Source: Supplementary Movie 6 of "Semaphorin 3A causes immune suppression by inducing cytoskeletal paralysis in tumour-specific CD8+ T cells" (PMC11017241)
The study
The authors test how the secreted guidance protein semaphorin-3A (Sema3A) acts on activated mouse CD8+ T cells, including their adhesion, movement and actin cytoskeleton, and what part myosin-II may play.

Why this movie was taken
It belongs to a drug-order experiment. An OT-I CD8+ T cell, activated for 48 hours, sits on a surface coated with ICAM-1 and anti-CD3. It is filmed in medium alone for about three minutes, then with Blebbistatin (a myosin-II inhibitor) for about three minutes, then with recombinant Sema3A (Sema3A S-P) also added for about three minutes. Labels in the frames name what has been added. It is a single grey panel of interference reflection microscopy (IRM), with no fluorescent marker; IRM shows the cell's interface with the surface, and close contact generally looks dark. Stated rate 1 frame per second, though about half of the file's frames appear to be repeats; printed clock 00:00 to 08:58 (min:s). A few frames around each addition may have been removed. Scale bar 10 µm.

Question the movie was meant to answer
What do the cell's contact area, outline and edge activity do in each of the three conditions, and do they differ?

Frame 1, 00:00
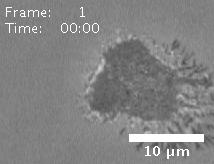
The activated OT-I CD8+ T cell has already spread on the coated surface and built a broad adhesive interface, much like the synapse it would form on a target cell. Anti-CD3 engages its T-cell receptor and ICAM-1 binds its integrin LFA-1. In T cells generally, receptor signalling raises LFA-1 affinity, actin polymerising at the edge pushes the membrane outward, and retrograde actin flow with myosin-II contraction pulls inward, so contact area reflects the balance between them. Sema3A, acting through neuropilin-1 and plexin-A receptors, can disturb this balance. Giving Blebbistatin first tests whether any effect of Sema3A needs myosin-II motor activity.

For now the cell is in medium alone. Its close contact is one continuous dark footprint, roughly 11-12 µm across and lobed rather than round; mottling inside it suggests small variations in membrane-to-surface distance. The edge is asymmetric. One flank is fairly smooth, with a bright rim where membrane probably lifts off the glass, while the opposite side carries a fringe of fine, roughly radial processes several micrometres long that touch down in dark streaks. These could be retraction fibres left by withdrawing membrane, or filopodia and microvilli probing outward; a single frame cannot separate these, nor show whether the cell is moving.

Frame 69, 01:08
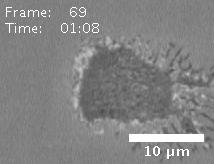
The T cell is crawling slowly while staying adhered, advancing on its smoother flank and gradually letting go opposite. Its new contact first fills the concave stretch between the two leading lobes. The front edge moves by about 2 µm there and 1 µm or more elsewhere, but the anchored fibres behind the cell shift the same way together by 0.5-0.6 µm. That common shift is probably field drift, leaving roughly 1.5 µm and at least 0.5 µm of true advance. The lobes thus merge into one broad, nearly straight front. The rear hardly recedes relative to its fibres, by less than half a micrometre, while the upper lobe pulls in by about 1 µm, so contact area stays roughly constant: the cell relocates its adhesion rather than spreading.

The front's bright fringe changes shape from moment to moment, suggesting lamellipodial membrane that lifts and ruffles before touching down, probably driven by branched actin and stabilised by LFA-1 and TCR binding. Behind the cell, the thickest process keeps its place among the other fibres, favouring retraction fibres for much of this fringe, although finer processes do rearrange. Myosin-II probably helps release the rear, but that is untested in medium alone. This restless, area-conserving behaviour is the baseline for Blebbistatin.

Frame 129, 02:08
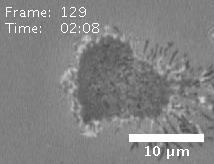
The T cell has slowed its advance and is now reshaping its adhesion, widening the front while the rear first reaches back and then narrows. Its mid-front contact edge shifts back and forth by about half a micrometre with little net gain once field drift is allowed for, although ruffling membrane still forms beyond it. The upper end of the front instead pushes outward by a little over 1 µm: a narrow projection touches down first, partly withdraws, and a broader contact then fills in beside it. Local bursts of actin assembly, with LFA-1 and TCR bonds holding the new contact, would explain this stepwise gain.

At the rear, contact spreads out between the anchored fibres into a pointed tail, reaching about 1 µm further back by 01:32, then peels away again within about 10 seconds. The lower rear corner lets go by about 1-2 µm, so the footprint ends up tapering backward with its area roughly constant. Several dark streaks off the upper rear flank keep their spacing, supporting substrate-anchored fibres. Retraction probably involves actomyosin, but weakening adhesion could contribute. Still in medium alone, the cell shows that stalling, transient tails and changes in outline belong to its baseline, so Blebbistatin's effect must exceed them.

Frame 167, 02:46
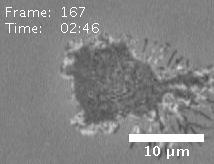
The T cell is creeping forward again, still in medium alone, gaining contact at its front while its upper margin and rear let go. The mid-front advances by roughly half a micrometre. Its rounded upper corner squares off, and in the last few seconds a small projection touches down there while bright, lifted membrane thickens at both front corners. Branched actin is probably driving these corner bursts. The top of the footprint withdraws by about 1 µm, so much of the earlier upper gain is lost: new contacts are provisional here.

The rear narrows slowly, then recedes by up to about 1 µm late in the interval, leaving a thick dark tether attached. Behind its lower flank, a residual adhesive patch persists at first, then breaks up into thin streaks, a direct sign that broad contacts can peel down to fibres. Actomyosin pulling on LFA-1 and TCR bonds probably contributes, but bond turnover alone could too. Contact area may fall slightly, so this baseline is not perfectly steady.

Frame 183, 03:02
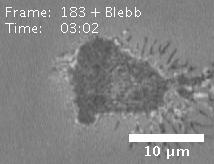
The T cell is still remodelling its edges in medium alone until 02:59, then jumps to a new shape in the first Blebbistatin-labelled frame at 03:00. Before the addition, contact fills in and rounds off the upper front corner while the mid-front gains little. The rear stops simply letting go: close contact spreads back along its lower flank, while the thick tether shortens and breaks into patches, so adhesion is being redistributed there.

From 03:00 the lower front corner has shrunk to a narrow foot beside a straighter flank, and the lifted ruffles have thinned except for a feathery fringe at the upper front. The top of the footprint reaches only about half a micrometre further out by 03:02, and total contact area is nearly unchanged. So large a change in one step makes missing frames likely. Weaker contractile tension could contribute, but Blebbistatin must first enter the cell, so ordinary remodelling or disturbance from adding fluid remains equally plausible. Stationary rear fibres show that the cell itself changed shape.

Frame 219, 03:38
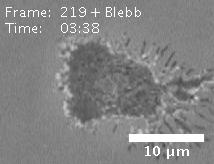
The T cell keeps remodelling its edge under Blebbistatin and still creeps forward, with no abrupt spreading or collapse of its adhesion. The narrow lower-front foot refills into a broad corner, gaining up to about half a micrometre forward, while the upper front corner juts forward, smooths, and ends about 1 µm ahead. The top flattens, draws to a point and rounds off again, ending just under 1 µm lower. The rear largely holds until about 03:26, then recedes by roughly half a micrometre, leaving its thick tether and a detached patch behind; the fibres shift slightly too, so small displacements include field drift.

Ruffling returns along the front, becoming beaded by 03:38 with small dark touchdowns, so the thinning at 03:02 was temporary. Actin-driven protrusion therefore probably continues without full myosin-II activity. In other migrating T cells, myosin inhibition makes the rear uropod hard to detach [PMC4136924]; here some release persists, through residual motor activity, bond turnover or front-generated tension. The drug may still be taking effect, and contact area remains near baseline.

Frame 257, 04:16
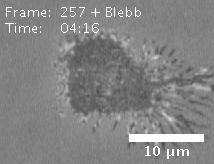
The T cell is rounding its adhesion into a more compact footprint under Blebbistatin, with little net forward travel. Its front gains about half a micrometre by 03:57, then gives it back, while a broad, restless fringe of lifted membrane persists ahead of it. The gain that lasts is at the top: a narrow projection touches down at 03:57, then contact fills in around it, as in medium alone. The lower front corner shrinks by about 1 µm, so total area stays roughly similar.

The rear broadens and holds until about 04:03, then recedes by roughly 1 µm, fanning out fine fibres. Behind it, the old patch merges with the tether and breaks up; another forms below, lasts some 10-15 seconds, and splits into streaks, probably membrane between fibres briefly touching down. Delayed release could fit weaker contractility, but pauses also occurred in medium. That release still happens suggests bond turnover, membrane tension or residual myosin-II suffices.

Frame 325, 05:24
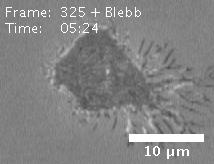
The T cell is pushing its front forward again under Blebbistatin while its rear holds, so its adhesion stretches into an angular shape without clear net spreading. The front gains roughly 1 µm by 04:50, stalls, then juts forward again after 05:13, ending nearly 2 µm ahead at its tip. A brief touchdown at the lower front corner is lost by 04:39, and a later foot there also retreats. Branched actin can evidently still drive local protrusion, although each contact remains provisional.

Behind, contact spreads along the lower rear flank into a tail several micrometres long at 04:50, then peels away by 05:01. The main rear edge ends almost where it began, while the thick tether thins and fragments. Front advance outpacing rear release fits weaker contractility, but similar pauses occurred in medium. The straight or concave edges at 05:24 suggest tension between anchored points, probably from membrane, cortical actin or residual myosin-II. Ruffling is now concentrated near the tip, though sharper focus may contribute to the crisp outline.

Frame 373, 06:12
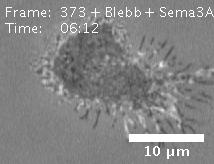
The T cell rounds and trims its adhesion under Blebbistatin, then shows a more uneven interface just after Sema3A is added, though without abrupt collapse. By 05:48 the concave edge below the front tip has filled and the angular outline has smoothed, so the anchored tension inferred at 05:24 was transient. At 05:32 a contact tail about 3 µm long forms at the lower rear, shrinking to a foot by 05:40 and retreating soon after. Meanwhile the fragmented tether becomes continuous again, so rear adhesion can be rebuilt. Before any Sema3A, the lower margin has also drawn in by about 1 µm and the upper rear flank has become notched by 05:53.

Sema3A is labelled from 05:59, and the cell's outline jumps at 06:00, so frames are probably missing. A new lower-front corner is present after the jump and is lost by about 06:06. The upper rear notch turns paler and the lifted fringe ahead of the tip looks broader, but contact area stays close to that at 05:24. By 06:12 the footprint is speckled, suggesting uneven membrane-to-glass spacing. Sema3A signalling could be weakening LFA-1 adhesion or cortical actin, but fluid addition or refocusing could explain this equally. With the front tip holding and the main indentations already under way in Blebbistatin, a distinct Sema3A effect is not yet established.

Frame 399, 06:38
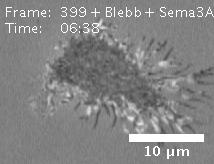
The T cell is redistributing its adhesion under Blebbistatin plus Sema3A, rebuilding contact at the rear while losing more at the top and lower front. By 06:21 close contact has spread about 1.5 µm along the lower rear into a blunt tail, which largely persists. The upper rear indentation gradually straightens, so the footprint becomes a narrower diagonal wedge. The lower-front margin draws in by up to about 1 µm beneath a broad film of lifted membrane, and the top withdraws by 1-2 µm, mostly after 06:29, leaving bright membrane behind.

The front tip hardly advances, so protruding membrane there is failing to become lasting contact. Contact area falls by roughly a tenth, most of it lost at the top, though the label hides part of that margin. Sema3A could be weakening actin-driven protrusion or LFA-1 anchorage, but earlier corner losses looked similar. The speckling at 06:12 fades within seconds, so it was not lasting loosening and may partly have been refocusing. Rear regrowth argues against general de-adhesion so far.

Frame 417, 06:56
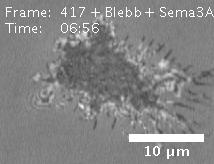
The T cell is losing contact along its front but can still make new contact elsewhere with Blebbistatin and Sema3A both present. Its front tip draws back by slightly under 1 µm and the upper front margin withdraws by about 1 µm, mostly by 06:47, so the leading side becomes blunter. From about 06:53 a new projection touches down at the top and reaches roughly 2 µm outward by 06:56, while a small foot forms on the lower margin. Membrane-to-contact conversion is therefore not generally blocked, limiting what the stalled tip at 06:38 implies.

Ahead of the tip, a thin process extends by 06:44 and partly touches down, and a ring-fringed rounded membrane appears beside it from 06:47, probably a curled ruffle or small bulge above the glass. Weaker actin or LFA-1 anchorage at the front could explain this, but so could baseline edge turnover. The rear tail changes little, fibres remain anchored, and total contact area appears broadly maintained, without clear contraction.

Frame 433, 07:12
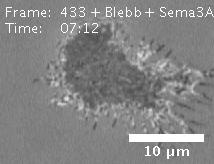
The T cell is shifting its adhesion from the front tip to the top and rear, becoming rounder and regaining contact under Blebbistatin plus Sema3A. The pointed tip holds until about 07:07, then peels back by roughly 1 µm, leaving a small dark remnant ahead. Meanwhile the top projection persists and broadens. Contact spreads between it and the upper front corner, mostly after 07:07, replacing much of the lifted fringe there, though the label hides part of this margin. The lower arch also fills in by 07:09. Total contact area rises by nearly a tenth, recovering most of the loss seen by 06:38.

Membrane can therefore still convert into adhesion, probably through local actin assembly and LFA-1 and TCR binding, so the front's retreat looks like redirected protrusion. Local Sema3A-induced weakening remains possible. The ring-fringed membrane loses its form by about 07:04, so it was transient. At the rear, close contact moves back by about 1 µm beside the old tether, and lifted membrane reaches 1-2 µm further back along anchored fibres. This resembles turnover rather than contraction.

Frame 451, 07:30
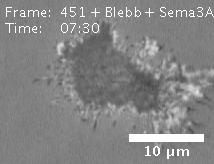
The T cell is shifting its adhesion backward under Blebbistatin plus Sema3A, losing contact along its front while building it at the rear. The front face draws in by about 1 µm, mainly from 07:18 to 07:27. Much of the upper-front contact gained by 07:12 also peels away, leaving a narrower top projection and a bright, lifted bulge at the upper corner. From about 07:21 close contact fills the lower rear into a broad lobe, gaining roughly 1 µm or slightly more, and lifted membrane spreads several micrometres further along the upper anchored fibres. Fibres below and ahead keep their places, so this is not field drift.

Actin-driven membrane is probably refilling a rear where LFA-1 and TCR anchors remain. Weak front-rear polarity could follow myosin-II inhibition, Sema3A signalling or both; rear regrowth under Blebbistatin alone was briefer and narrower. Total contact area changes little, so the cell is relocating adhesion rather than contracting.

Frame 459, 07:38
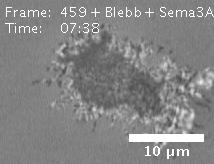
The T cell is giving up contact at its top while keeping the rear lobe it has just built, with Blebbistatin and Sema3A both present. The top projection narrows, mostly after 07:35. By 07:38 lifted membrane has replaced its front side, leaving a slim dark remnant; the broad contact ends about 1.5-2 µm lower, though the label hides part of this margin. The rear lobe instead holds and gains about half a micrometre at most, and the front face barely moves, so contact area probably falls slightly.

The top thus peels from its flank before its tip releases, as expected if a few LFA-1 and TCR bonds outlast their neighbours. Sema3A could be weakening that anchorage or the actin behind it, but top contacts were also provisional before Sema3A. Lifted membrane around the cell breaks into fine, shifting touchdowns, consistent with continued ruffling, although sharper focus from 07:31 exaggerates the texture. Loss remains local, without whole-cell contraction.

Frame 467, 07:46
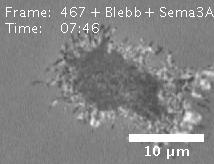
The T cell is largely holding its adhesion while trimming the lower front and extending the lower rear, still with Blebbistatin and Sema3A both present. The lower front face draws in by roughly half to 1 µm, whereas the rear lobe stretches into a blunt point of similar length at its lower corner and the upper rear flank fills in slightly. A small notch of lifted membrane appears in the rear edge from 07:43 and stays. Contact area is therefore nearly unchanged, and the rear bias seen since 07:30 continues more slowly.

Around the upper front, the lifted fringe becomes a crown of fine, dark radial touchdowns. These could be retraction fibres left by the contact lost there, or new filopodia-like probes; either way the membrane margin remains in intermittent contact. Behind the lobe, thin strands cross the lifted membrane and a dark touchdown persists along an anchored fibre, suggesting that old fibres guide re-adhesion. Nothing here indicates whole-cell contraction.

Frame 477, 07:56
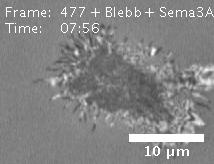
The T cell is peeling its adhesion away from the upper front while extending its lower rear, continuing the backward shift under Blebbistatin plus Sema3A. The upper front corner recedes by about 2 µm, mostly from 07:49. Dark radial streaks lengthen inward behind the withdrawing edge while their outer ends stay nearly put, which favours retraction fibres over new filopodia for much of the crown seen at 07:46. Release therefore remains possible with myosin-II inhibited, probably through bond turnover, membrane tension or residual motor activity, perhaps aided by Sema3A weakening LFA-1 anchorage.

Loss is not uniform: a front lobe just below gains up to about 1 µm, and the lower rear point lengthens by about 1 µm as the rear notch softens, so actin-driven contact formation persists. Fainter, brighter mottling between the lobe and the main footprint suggests slight lifting inside the contact. Area probably falls modestly, but one local retraction cannot separate Sema3A's effect from ongoing turnover.

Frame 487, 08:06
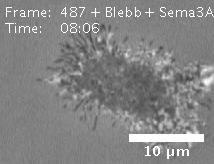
The T cell is loosening the front half of its interface while contact fills in along the rear flank, with Blebbistatin and Sema3A both present. The upper front margin recedes by a further half to 1 µm. The lobe gained by 07:56 merges with the main footprint, then its outer edge begins to draw back. The crown's streaks lengthen inward from fixed outer ends, and similar fibres lengthen along the lower front, so retraction now involves more of the leading side.

From about 08:01 the front of the footprint becomes paler and speckled while the rear stays darker. This probably reflects membrane lifting slightly as LFA-1 and TCR bonds turn over or cortical actin weakens, though a focus change could contribute. The rear flank gains roughly 1 µm, but lifted membrane cuts into the lower rear point, so that extension was provisional. Area probably changes little or falls slightly. Sema3A could favour this weakening; the continued retraction shows only that full myosin-II activity is probably not required.

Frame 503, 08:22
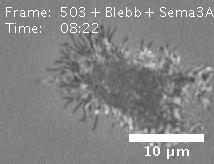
The T cell is still moving its adhesion rearward with Blebbistatin and Sema3A both present, narrowing the front while anchoring the rear at two points. The front recedes by roughly 1 µm, and by more at its upper corner, leaving lifted membrane between fibres whose outer ends remain fixed. At the lower rear, contact fills back in and extends by about 1.5 µm, so the loss there at 08:06 was temporary. Higher up, separate touchdowns along the old tether join the footprint as a dark arm 2-3 µm long, supporting re-adhesion along anchored fibres.

Actin-driven protrusion, stabilised by LFA-1 and TCR binding, probably rebuilds these contacts. The speckled lifted membrane between them mostly clears, probably by withdrawing or rising further from the glass. Front paleness comes and goes with focus, weakening the 08:06 suggestion of progressive loosening. Contact area holds at the low it has gradually reached, roughly a fifth below its level in medium alone. Front release with rear gain still argues against general de-adhesion, though Sema3A could bias where contacts fail.

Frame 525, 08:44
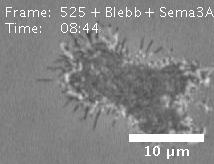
The T cell is rebuilding close contact at both ends with Blebbistatin and Sema3A still present, and its footprint grows for the first time in a while, by about a quarter, back to its size in medium alone. From about 08:33 contact fills in between the front fibres, moving the leading margin forward by roughly 2-3 µm and ending as a rounded, bright-rimmed lobe. The rear arm hardly lengthens but widens into a broad corner, partly closing the gap to the lower foot. Only the lower flank deepens its indentation slightly.

Actin-driven protrusion probably pushes membrane back along fibres still held by LFA-1 and TCR bonds, which would make re-adhesion quick. The new front contact is paler and mottled, so it may be less tightly apposed than the older centre. Along the upper rear flank, lifted membrane thins and exposes anchored fibres. The loss of front contact described since 07:30 was therefore largely reversible, which argues against sustained Sema3A-driven loss of adhesion under myosin-II inhibition.

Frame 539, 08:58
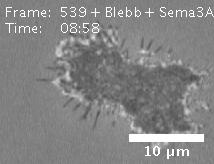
The T cell is consolidating its adhesion with Blebbistatin and Sema3A still present, and its footprint grows by about another 15%, exceeding its size in medium alone even though the scale bar hides its lower edge. At the rear, the lifted pocket between arm and foot closes by about 08:51. Contact fills outward by 1-1.5 µm, leaving a smooth concave edge between two points. The old tether darkens from 08:49, then its base widens into a pointed corner, further evidence of re-adhesion along anchored fibres. The concavity suggests membrane or cortical tension between those anchors.

At the front, contact spreads toward the upper corner until about 08:53, then partly lifts again behind a bright ruffled rim, while membrane below reaches along a fixed fibre. Front paleness largely disappears, so that new contact has probably tightened.

Across the three conditions, this cell keeps protruding and exchanging contacts. Its area dips by about a fifth under Blebbistatin plus Sema3A and then recovers fully, without sustained contraction. That fits Sema3A needing myosin-II to contract T cells, but one cell without Sema3A alone cannot establish it.

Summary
The T cell holds the surface through LFA-1 bound to ICAM-1 and T-cell receptors bound to anti-CD3. In T cells generally, actin polymerisation pushes the edge out while retrograde flow and myosin-II pull inward. In medium alone (00:00-02:59), the front creeps forward about 2 µm relative to the anchored fibres, filling contact at its front and peeling its rear down to fibres. Under Blebbistatin (labelled from 03:00), it keeps ruffling, protruding and releasing its rear, with pauses and transient tails, gains another 1-2 µm, and becomes angular at 05:24.

After Sema3A is added (labelled from 05:59), contact dips by 06:45 and partly recovers by 07:12. Contact then leaves the front and top while the rear refills, and the footprint reaches its smallest size at about 08:05-08:20. From about 08:33 contact expands at both ends. By 08:58 the cell is elongated and its footprint is the largest of the movie. It never undergoes sustained contraction.

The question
Largely answered for this cell. Contact area is about 99 µm² in medium and 96 µm² under Blebbistatin, sliding to about 90 µm² just before Sema3A. With Sema3A added it dips to about 75-80 µm² (06:45 and 08:05-08:20), then reaches about 115 µm². The outline elongates stepwise, its length-to-width ratio rising from about 1.3 to 1.5 to 1.9, and becomes more indented after Sema3A. Edge activity does not fall: contact exchanged per 20 seconds is about 13 µm² in medium, 14 under Blebbistatin, 15 early after Sema3A and nearly 30 after 07:30, though fibres inflate the last figure. The fibre-bearing fringe on the leading side is widest around 08:15-08:30.

In the companion movie with the opposite drug order, Sema3A alone shrinks another cell's contact from about 100 to about 11 µm² within three minutes, and adding Blebbistatin restores it to about 70. The small, reversible dip here is therefore consistent with Sema3A needing myosin-II to collapse adhesion. However, one cell per order, no vehicle-timed control, jumps in the image at both additions, slow field drift and focus changes prevent attributing the smaller differences to either drug.

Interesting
Contact re-forms along old retraction fibres (08:22-08:58), whose outer ends stay fixed while the contact edge retreats and returns. Fibres may act as adhesive memory, easing return over used ground. I am confident of the re-contact, less of guidance. Test: image membrane, actin and LFA-1 together, and compare re-adhesion on fibre-bearing and bare surface.

Adhesion shifts backward: the front ends behind its 06:56 position while the rear reaches several micrometres further out by 08:58. Blebbistatin alone promotes symmetry breaking in synapse-forming T cells [PMC7049817], and Blebbistatin-treated T cells can form two leading edges [PMC4136924], so weakened front-rear polarity from myosin-II inhibition is plausible; Sema3A or a spontaneous reversal could also contribute. Confidence in the shift is high, in its cause low. Test: track many cells with each drug alone, both orders and vehicle, with a polarity reporter.

Contact still peels away under Blebbistatin, with fibre ends fixed (07:56). Bond turnover, membrane tension or residual motor activity could suffice. I am confident of the release, but not of the mechanism. Test: confirm inhibition with traction-force measurements, use photostable Blebbistatin or myosin-IIA-deficient cells, and vary ICAM-1 and anti-CD3 density.

